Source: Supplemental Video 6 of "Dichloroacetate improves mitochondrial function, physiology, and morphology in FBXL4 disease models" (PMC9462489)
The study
The authors use worm, zebrafish and human fibroblast models of FBXL4 mitochondrial disease, an inherited disorder, to study how the disease works and to test a candidate drug, dichloroacetate (DCA).

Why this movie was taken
It is part of the tests of neurologic and muscular function in zebrafish larvae. The fish are homozygous fbxl4 sa12470 mutants at 7 days post-fertilization, kept in 2.5 mM chloramphenicol, an inhibitor of mitochondrial translation used as a stressor, from day 2. No DCA was given; a companion movie shows mutants given chloramphenicol plus 5 mM DCA. The movie records the response to a tap stimulus. It is a single view of several free larvae in liquid, in ordinary transmitted light with no fluorescent marker. The frames carry no treatment label; the identification rests on the file's caption. Frame interval, playback speed and the moment of the tap are not given. The scale bar reads only "100 pixel", with no physical calibration.

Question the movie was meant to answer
How do chloramphenicol-treated fbxl4 mutant larvae behave when tested with a tap?

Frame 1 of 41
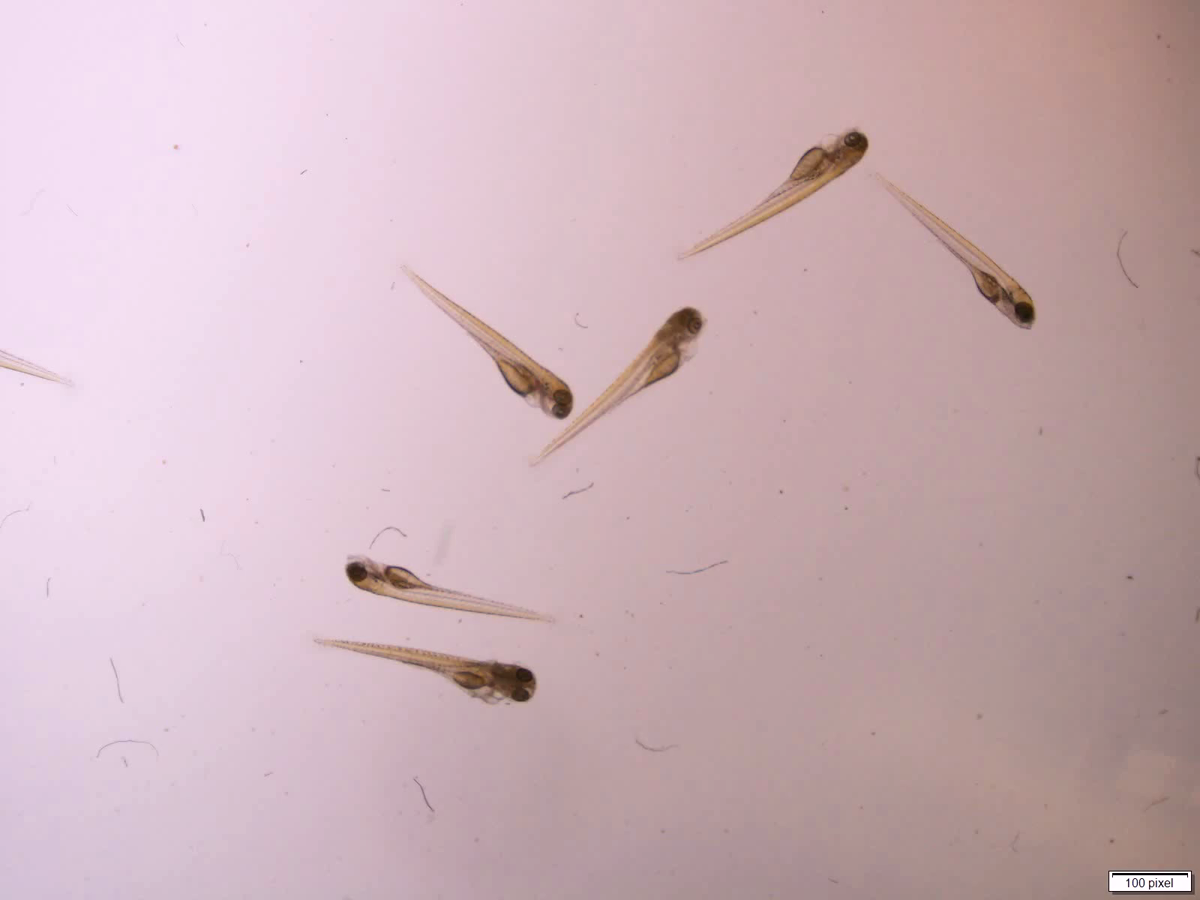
These zebrafish larvae are about to have their startle circuit tested. In healthy larvae, a tap excites hair cells of the inner ear, which drive the Mauthner neurons of the hindbrain. Each Mauthner axon crosses to the opposite side of the spinal cord and excites motor neurons, so the trunk muscle contracts into a C-bend within milliseconds, and swimming follows. Firing, synaptic transmission and repeated contraction all need ATP. Loss of FBXL4, a mitochondrial outer-membrane protein, is known from other work to cause excessive mitophagy and mtDNA depletion. Chloramphenicol adds to this by blocking synthesis of the mtDNA-encoded respiratory-chain subunits.

Six whole larvae and one tail tip are in view, all with straight trunks and none caught in a bend. Most lie on their sides, with the belly in profile; the lowest is rolled less and shows both eyes. Healthy larvae at 7 days usually hold themselves dorsal side up, so balance or muscle tone is probably impaired. The amber, dark-rimmed belly mass is probably unabsorbed yolk, and I see no clearly inflated swim bladder, which could itself explain the tilt. Eyes, pigment and body axis have formed, so gross patterning looks intact. One frame cannot distinguish rest from paralysis or death; the tap response has to address that.

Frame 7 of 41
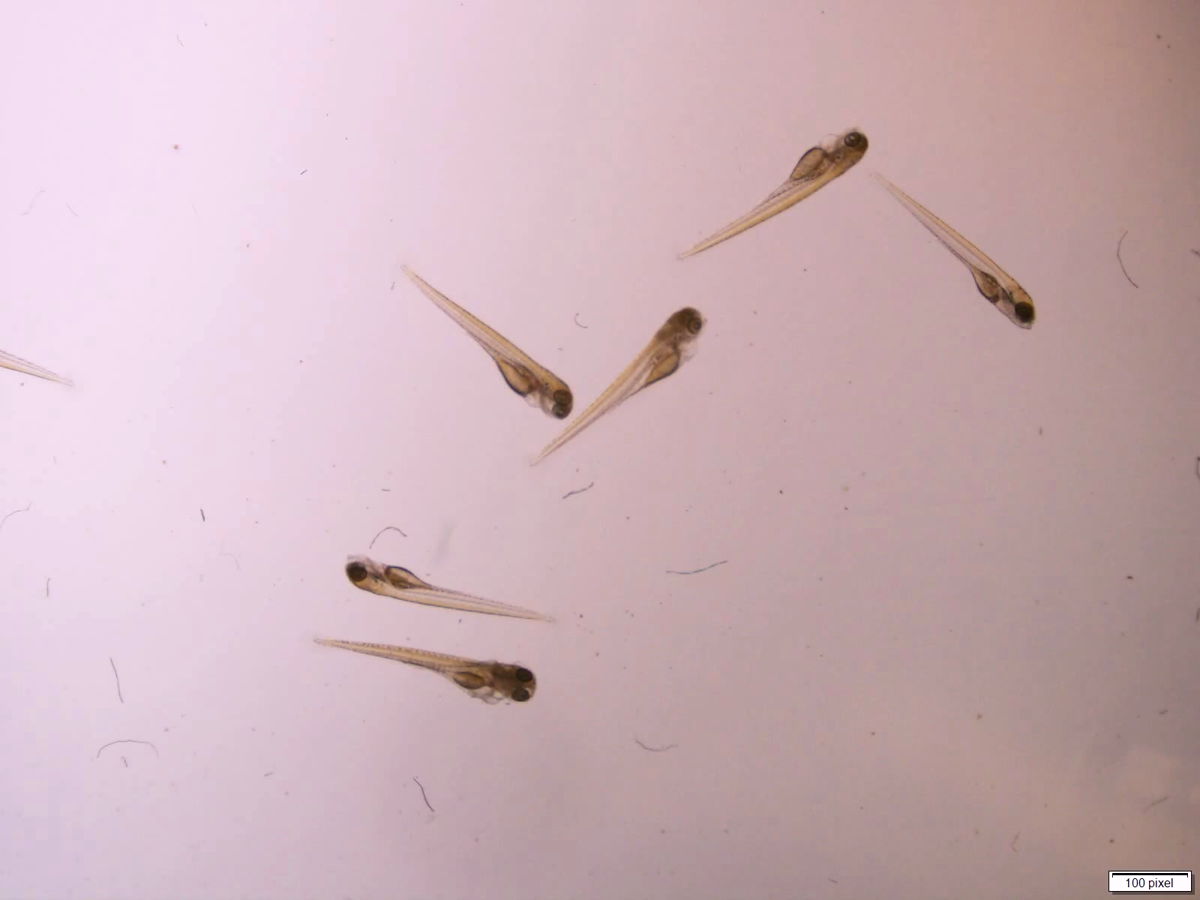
The larvae stay motionless: none bends, turns or swims, and every head and tail tip keeps its place, including the tail at the edge of view. A C-bend can be short enough to fall between frames, but the swim that normally follows would leave a larva displaced or reoriented, so no escape was completed here.

Nor does any side-lying larva right itself. In healthy larvae, vestibular signals from the inner ear drive postural corrections by the trunk and fins, so this persistent tilt fits weak balance control or low muscle output, though an uninflated swim bladder remains an alternative.

The moment of the tap is unknown, and nothing in the liquid visibly shifts to mark it, so this may be only the pre-stimulus baseline. Healthy larvae also pause between swim bouts, so the stillness cannot yet be read as a failed startle, nor as energy failure, paralysis or death.

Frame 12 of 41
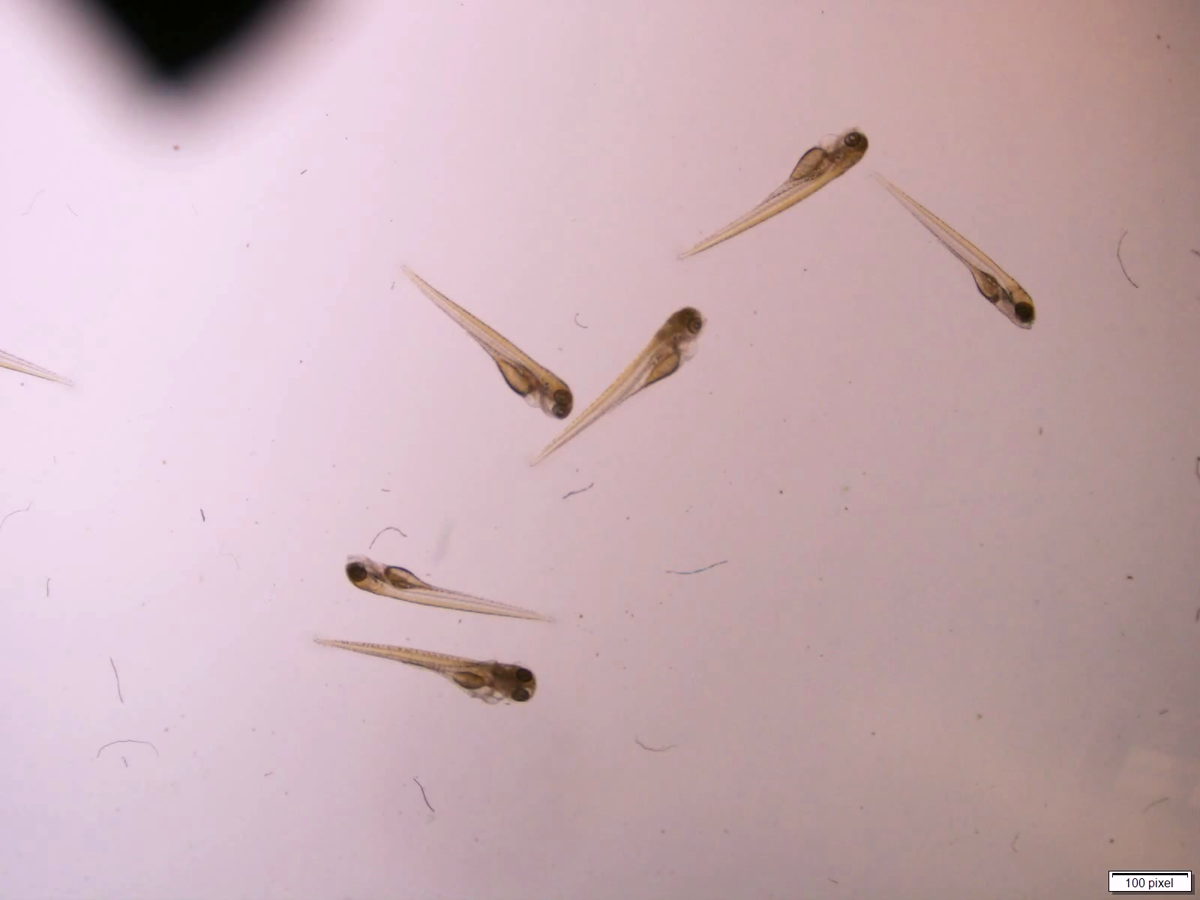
The larvae are still at rest as the stimulus arrives. An out-of-focus dark object, probably the tapping tool held above the focal plane, enters beyond the tail of the nearest whole larva, and no larva bends, rolls or changes heading. The earlier stillness was therefore probably pre-tap baseline, with no spontaneous swim bout completed by any larva in view.

The frames don't show whether the tool has touched the dish: neither the larvae nor the loose debris is jolted. Silence of the hair cell–Mauthner pathway therefore cannot yet be called a failed startle, since the hair cells may not have been stimulated.

The object may also be a visual stimulus. In healthy larvae of this age, a looming shadow can drive escape through the retina and optic tectum. None is seen here, but the object appears in only one frame, is small and off to one side, so this says little about vision. The frames after contact will be the real test.

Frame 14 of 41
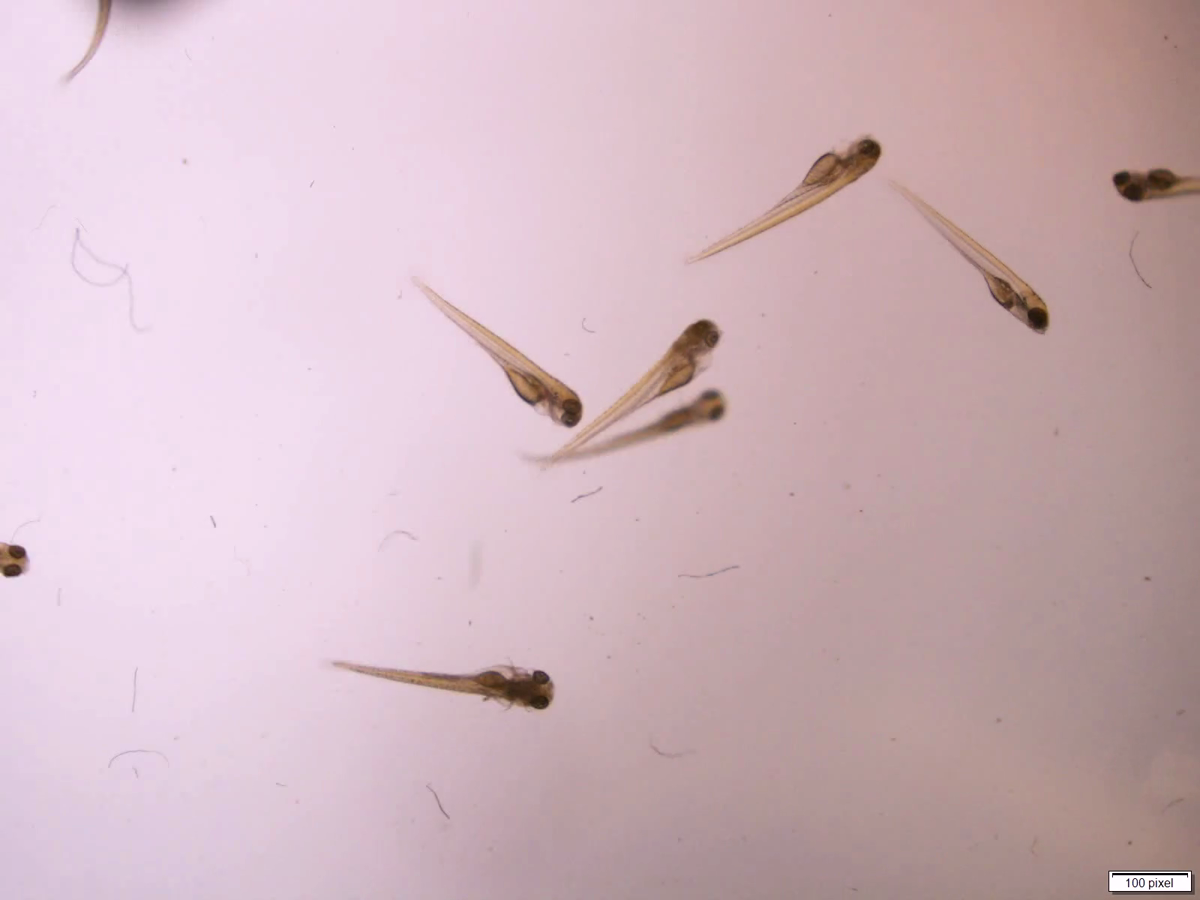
The tap has now probably landed, and it splits the group: some larvae swim while others stay inert. The dish shifts slightly as the tool withdraws. The side-lying larva above the lowest one has left its place, and the tail tip at the edge is gone. Others appear: two heads at opposite edges, a curved tail near the tool, and a blurred larva beside the central one, probably higher in the water. Nearby debris mostly moves only with the dish, so swimming explains this better than flow. I cannot match arrivals to departures, and any C-bend fell between frames.

The lowest larva has rolled through upright: both eyes show almost equally, its pectoral fins are spread, and its belly mass now lies toward the opposite flank from before. This could be active righting that overshot, or a passive roll set off by the jolt; the other silent larvae were jolted too and did not roll, which slightly favours some muscle effort.

The other four keep their straight trunks and tilt, shifting only with the dish. Their silence could reflect failure in hair cells, hindbrain, spinal cord or muscle, or death. Low ATP is plausible but untested here. At least some mutants clearly retain a working sensory-to-muscle pathway.

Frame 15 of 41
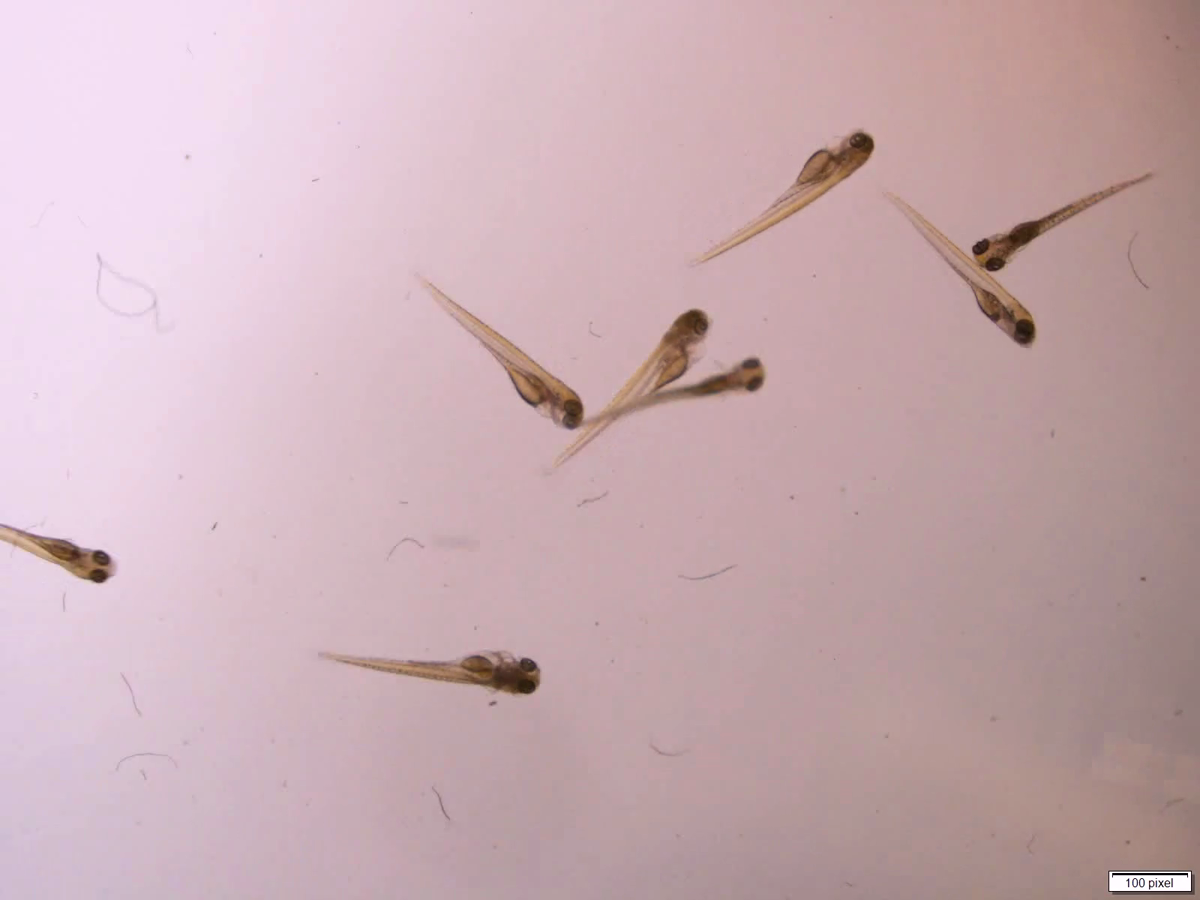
The responding larvae are still swimming, so in them the spinal circuits and trunk muscle can sustain locomotion beyond the first reaction. The larva entering beside the far side-lying one has swum in until its head lies against that larva's trunk, and the larva at the opposite edge has moved in head first. The blurred larva has advanced across the central one with a gently curved trunk, consistent with a tail beat. All three show both eyes, so they are dorsal side up, unlike the four inert larvae. Balance and motor output may therefore fail together, although swimming itself helps to stabilise posture.

The lowest larva has rolled further the same way, its belly mass now plainly on the flank opposite its starting tilt, and slipped slightly tail first. It has passed through upright without holding it, so its balance control is weak even if the roll was its own effort.

The inert four shift or turn a little without bending, more like passive drift in swimmers' wakes than muscle work. Even a larva passing close evokes no visible response in its side-lying neighbour. Without a frame interval, vigour cannot be judged.

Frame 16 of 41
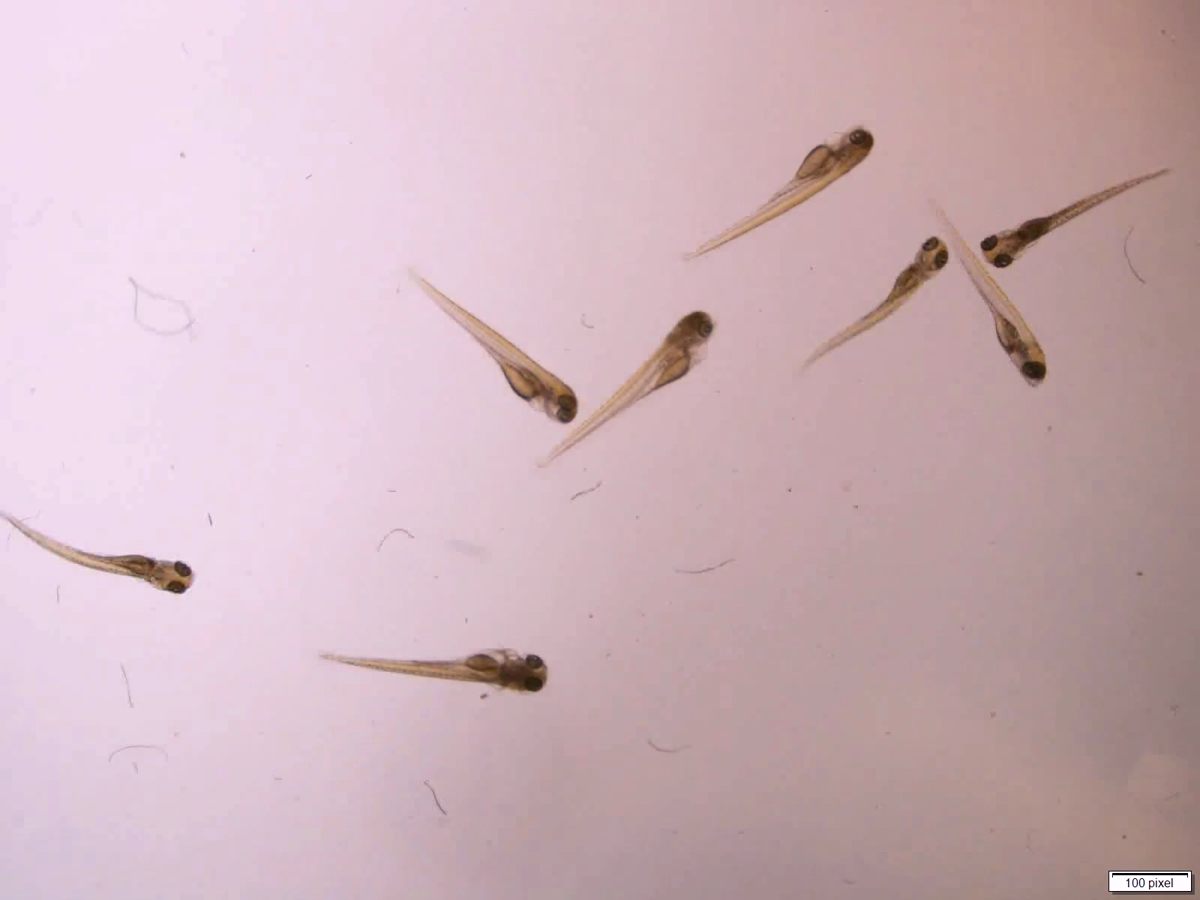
The escape response is now running at very different strengths in different larvae. The swimmer that was crossing the central larva has probably gone about one body length further and turned, with its trunk in a gentle bend; it has also come into focus, consistent with a change of depth. The larva entering from the opposite edge covered less than half a body length, its trunk also curved. The one beside the far side-lying larva has stopped, apart from a small shift. Hindbrain drive, spinal rhythm or muscle energy supply could set these differences, but so could normal pauses between bouts.

The far side-lying larva has moved and turned, yet its trunk stays straight. A push or wake from the swimmer now beside its trunk explains this better than its own swimming, though a brief tail beat could be missed. The other three inert larvae still show no bend. The lowest larva barely moves and stays tipped onto its new side, so its roll led to no sustained swim.

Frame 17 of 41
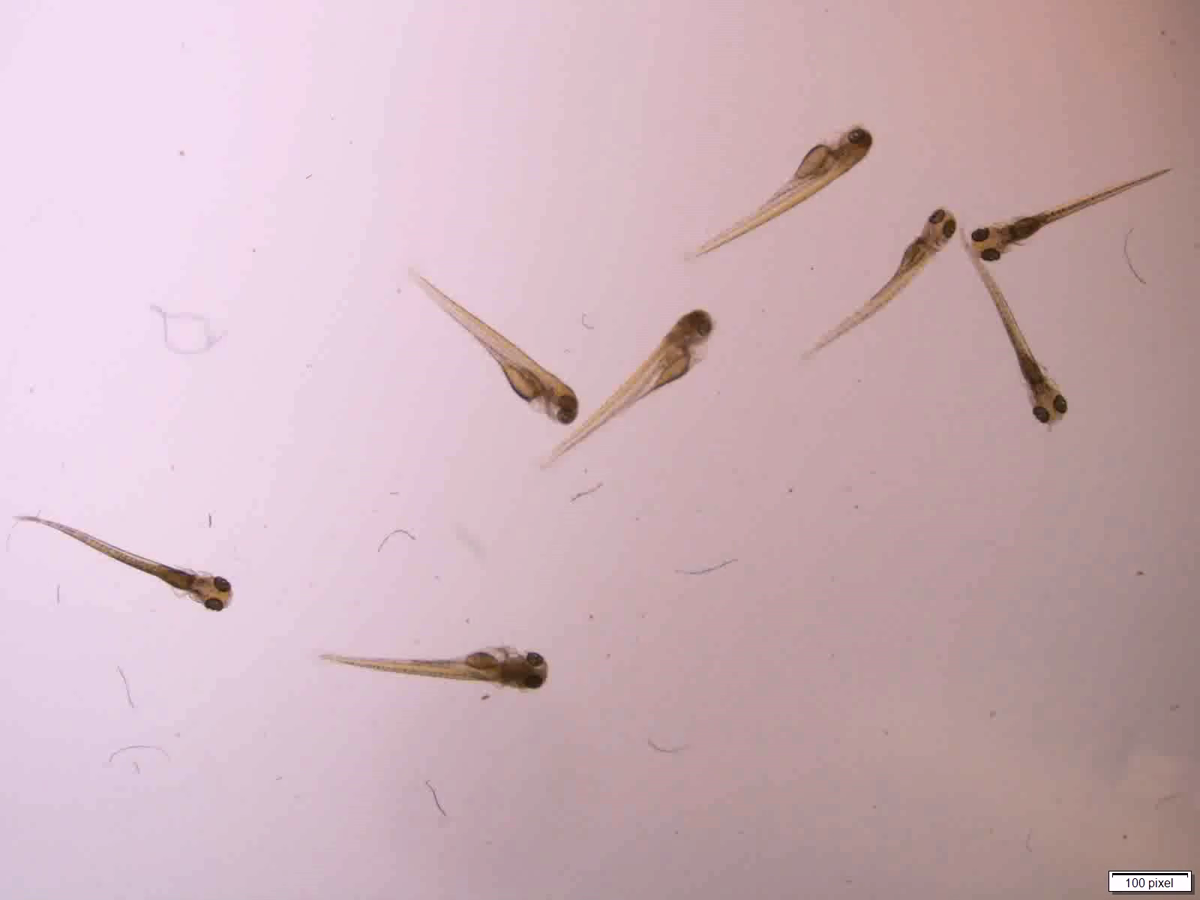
The far side-lying larva, which looked inert, has now righted itself. It has rolled dorsal side up so that both eyes show, and moved head first by roughly a quarter of its body length. Roll plus forward travel fits its own tail or fin strokes better than a neighbour's wake, so my earlier grouping of it with the inert larvae was wrong. Its balance and motor pathways therefore work at least briefly. Two other larvae's heads lie close to its tail, so touch or water movement on the skin or lateral line probably triggered it, though a late tap response is possible.

The larva entering from the opposite edge has advanced by a similar distance and rolled more upright, its tail tip curved, though a floating strand drifts the same way, so current may contribute. The swimmer near the far larva has mostly just straightened its trunk, as if its bout were ending.

The lowest larva and the three remaining side-lying larvae show no change. Lying on the side thus doesn't reliably mark an unresponsive larva.

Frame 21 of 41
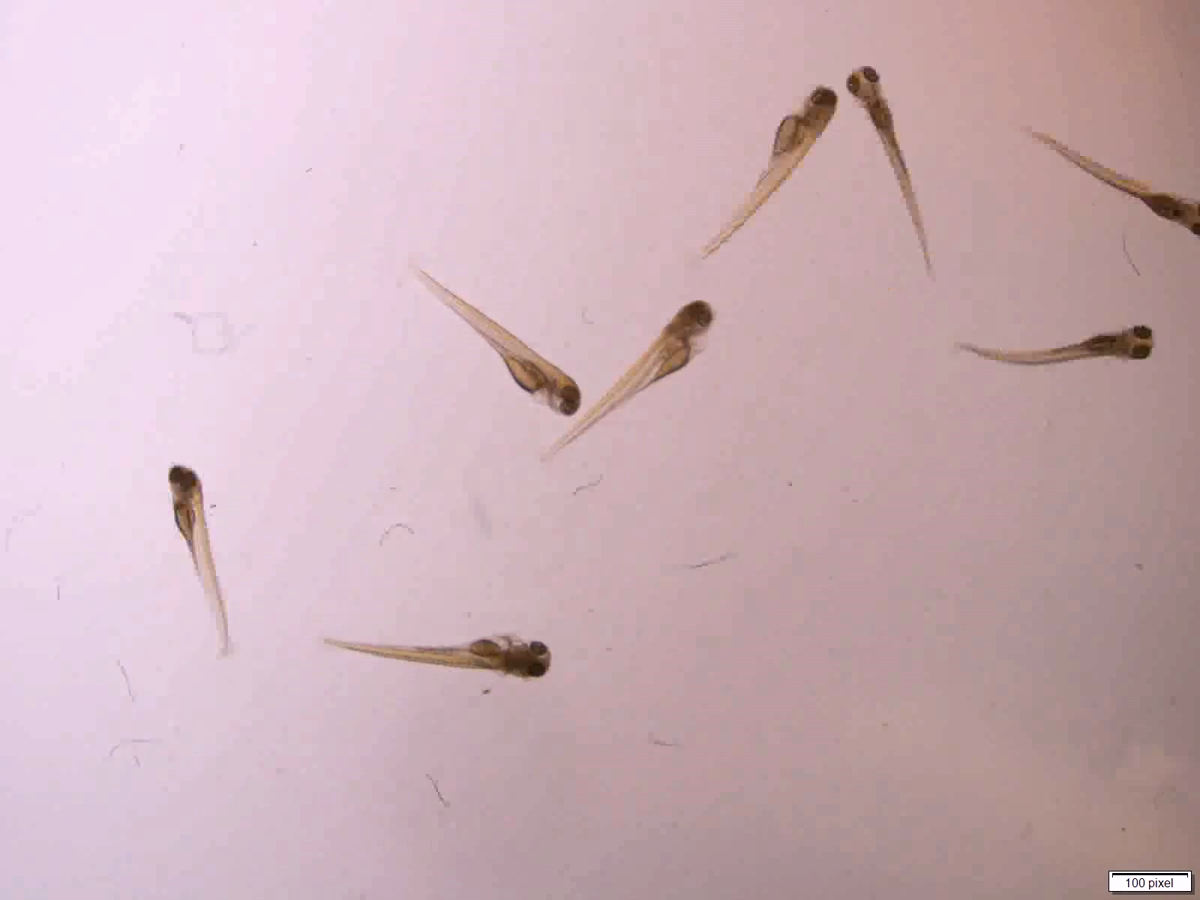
Four larvae fire a second burst of swimming, probably in response to another tap. They first rest without visible bending, as if their bouts had ended, then all four have moved by the next frame. The three that were clustered have scattered, one partly out of view and another with a curved tail, while a larva far from them has turned sharply. Crowding cannot explain that distant response. The dish shifts slightly, but no tool is visible, so the trigger remains inferred.

These mutants can therefore re-engage hindbrain, spinal cord and muscle after a short rest, which argues against complete exhaustion after one bout. The distant larva now shows its belly in profile, so it probably swam without holding its balance.

The side-lying larva beside one of the scattered swimmers has swung its head and curves slightly; a push or wake could explain this as well as weak muscle effort. The other two side-lying larvae and the lowest one move only with the dish. Repeated silence makes a normal pause less likely, but leaves sensory, motor and energetic failure unresolved.

